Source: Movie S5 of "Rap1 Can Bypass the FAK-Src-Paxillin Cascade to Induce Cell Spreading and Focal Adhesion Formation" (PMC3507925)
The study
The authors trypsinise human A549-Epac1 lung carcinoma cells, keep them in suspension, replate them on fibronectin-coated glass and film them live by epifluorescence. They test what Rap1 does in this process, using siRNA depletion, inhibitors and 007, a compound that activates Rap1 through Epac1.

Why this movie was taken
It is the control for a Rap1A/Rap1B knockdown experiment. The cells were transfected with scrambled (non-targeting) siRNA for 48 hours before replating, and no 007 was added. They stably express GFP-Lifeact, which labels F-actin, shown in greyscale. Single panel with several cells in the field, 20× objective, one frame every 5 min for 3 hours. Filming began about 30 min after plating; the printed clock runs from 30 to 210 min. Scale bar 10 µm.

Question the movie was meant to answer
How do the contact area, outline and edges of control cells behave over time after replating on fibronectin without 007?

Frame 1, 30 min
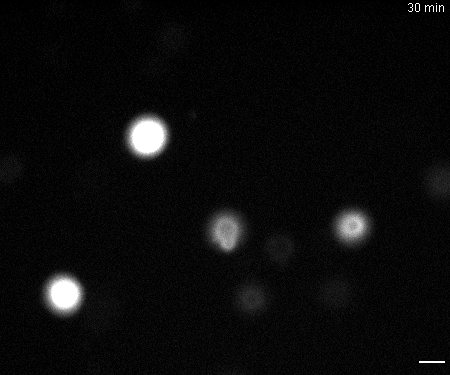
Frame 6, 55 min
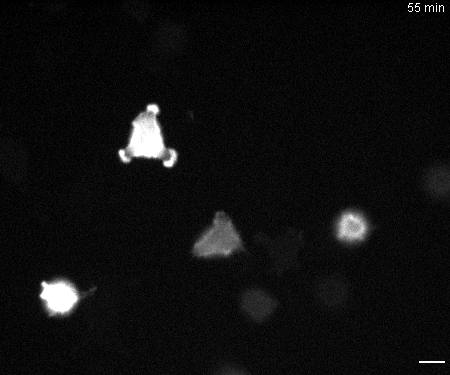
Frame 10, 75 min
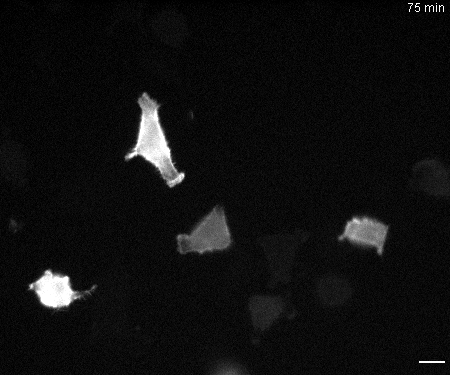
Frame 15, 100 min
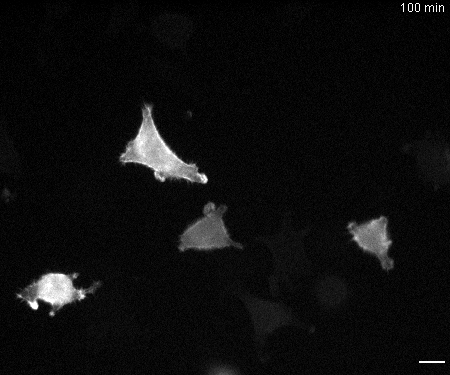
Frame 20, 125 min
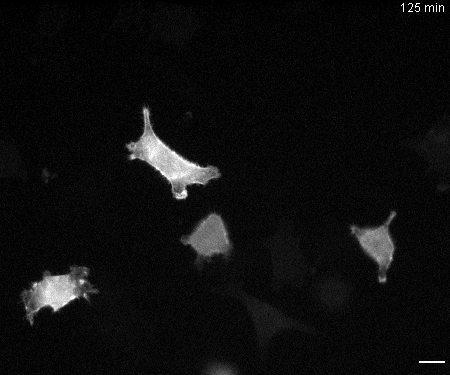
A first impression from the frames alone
The dim dividing cell stays round far longer before cleavage than the central cell does. Frames: the dim cell is round from 30 min, elongates at 130-135 min and is two-lobed by 150-155 min. The central cell spreads first, rounds at 145-150 min and furrows by 185 min, a round phase of about 35-40 min. If both mitoses lasted equally long, the dim cell was in interphase and failed to spread for over an hour while most neighbours spread. If it was mitotic throughout, its mitosis was long. Inference: dividing without prior spreading may prolong mitosis, or late G2 may already block new adhesion while existing adhesion survives. Either would bias spreading assays. One cell cannot separate these.

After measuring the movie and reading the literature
A seemingly round cell attaches weakly, then divides
A faint cell that seemed to stay round for 100 minutes before dividing grew slightly larger and sharper-edged for about half an hour and then reversed, which fits weak attachment followed by ordinary rounding for division, so this one cell gives no evidence of a slow division, although no DNA label was there to time it.

What cannot be settled comes first: without a chromatin marker, no movie here shows when the dim cell entered mitosis. The question is only whether its outline supports a long round phase.

The cleavage is real in this one cell. It elongates at 130-135 min, gains a bright actin midzone and is two-lobed by 150. The unchanged round phase is not. Fits to each frame show an area of 756 px with a blurred edge at 30-45 min, 944 px with a sharp edge at 60-95, and 823 px, blurred again, at 110-125. A synthetic unchanging cell on the same backgrounds stays at 749-782 px, and the central cell dimmed to this brightness is measured correctly, including its visible rounding. A round cell in S11 stays flat for 145 min.

Some measurements count against this. The right-hand cell's edge sharpens about 1 px without any area rise. With a smaller fit window the late re-blurring nearly vanishes, although the area rise and fall remains. The decline is noisy.

I therefore hold at about 65% that the cell attached weakly, then rounded for an ordinary mitosis. Reversal to elongation takes 30-45 min, 50 at most; the two clearly spread dividing cells counted, the central cell and one in S8, take 35-40 and about 30 min. Seen: the rise, the reversal, the cleavage. Untested: that they are flattening and mitotic entry, and any cause.

A late-G2 block on adhesion is not needed. The other cell dividing in S5 spread fully first, and an S11 cell failed to spread without dividing while filmed. Against my earlier count, S8 holds one probable division of a dim cell with no visible spreading: round from 30 to 55 min, two lobes by 70-80. Filming began too late to time it, and it was Rap1-depleted and given 007. No opened movie shows a long round phase before division (0 of 5).

The paper does not discuss division. Figure 2 shows one bright cell and means, and objects near background intensity were discarded. The nearest work, PMC9030014, already timed G2 and mitosis after replating with and without integrin ligand. PMC10104879 shows that mitotic cells do not spread and PMC6122981 that adhesions shrink in G2. What remains new is a description of one cell.

Verdict: cleavage confirmed, unbroken roundness not confirmed, and the proposed long mitosis or G2 block not supported.

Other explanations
1) Mitotic from 30 min, prolonged, with weak transient contact (about 12%). For: PMC10104879 (mitotic cells make only transient contacts); PMC9030014 (slower G2 and early mitosis without integrin adhesion); outline near-circular throughout. Against: area rise for about 35 min then reversal shortly before cleavage. The probable S8 division without visible spreading was round for only the >=30 min filmed, so it gives no sign of long mitosis.
2) Late G2 restrains new adhesion (about 13%). For: PMC6122981, adhesion complexes shrink in G2. Against: the central cell, which rounded at 145-150, spread fully from 35 min, so 1 of 2 cells dividing in S5 contradicts a general block; its G2 state is inferred.
3) Axial settling of this cell without flattening (about 10%). For: one focal plane; right-hand cell sharpened at constant area. Against: in the right-hand cell area did not rise; here it rises and falls at every window size tried (3 of 3).
4) Field defocus, noise or background step: rejected.

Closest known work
Nearest: PMC9030014 (opened, passages): cells trypsinised and replated before mitosis on PLL rather than fibronectin have longer G2 and early mitosis, timed with a DNA probe. Same: replating just before mitosis, adhesion against mitotic timing. Differs: integrin ligand withheld, BJ fibroblasts; here fibronectin, A549, no DNA label. 
PMC10104879 (opened, passages): mitotic HeLa cells bind matrix transiently and do not spread; arrested cells, force spectroscopy. 
PMC6122981 (opened, passages): adhesion complexes shrink in G2 in attached HeLa cells. 
PMC9106588 (abstract only): CDK1-cyclin B1 drives kindlin loss at mitotic entry.
Left as new: only the description of one A549 cell attaching weakly and re-rounding before division; no new mechanism.

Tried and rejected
Prolonged mitosis from 30 min (no support). Field defocus, noise, background step. My first count of 0 of 5 movies with division lacking visible spreading: withdrawn after the probable S8 case. Debris spot and bottom blob as focus references: unusable. Top dim cell of S5 as a control: it attaches itself and its fits fail after 135 min. S8 dim cell fit: unstable from 60 min. S11 dim-left cell: late fits unstable. S11 bright cell that rounds at 125-160 and re-spreads without visible cleavage: not counted as mitosis. First S12 sheet failed on colour, redone.

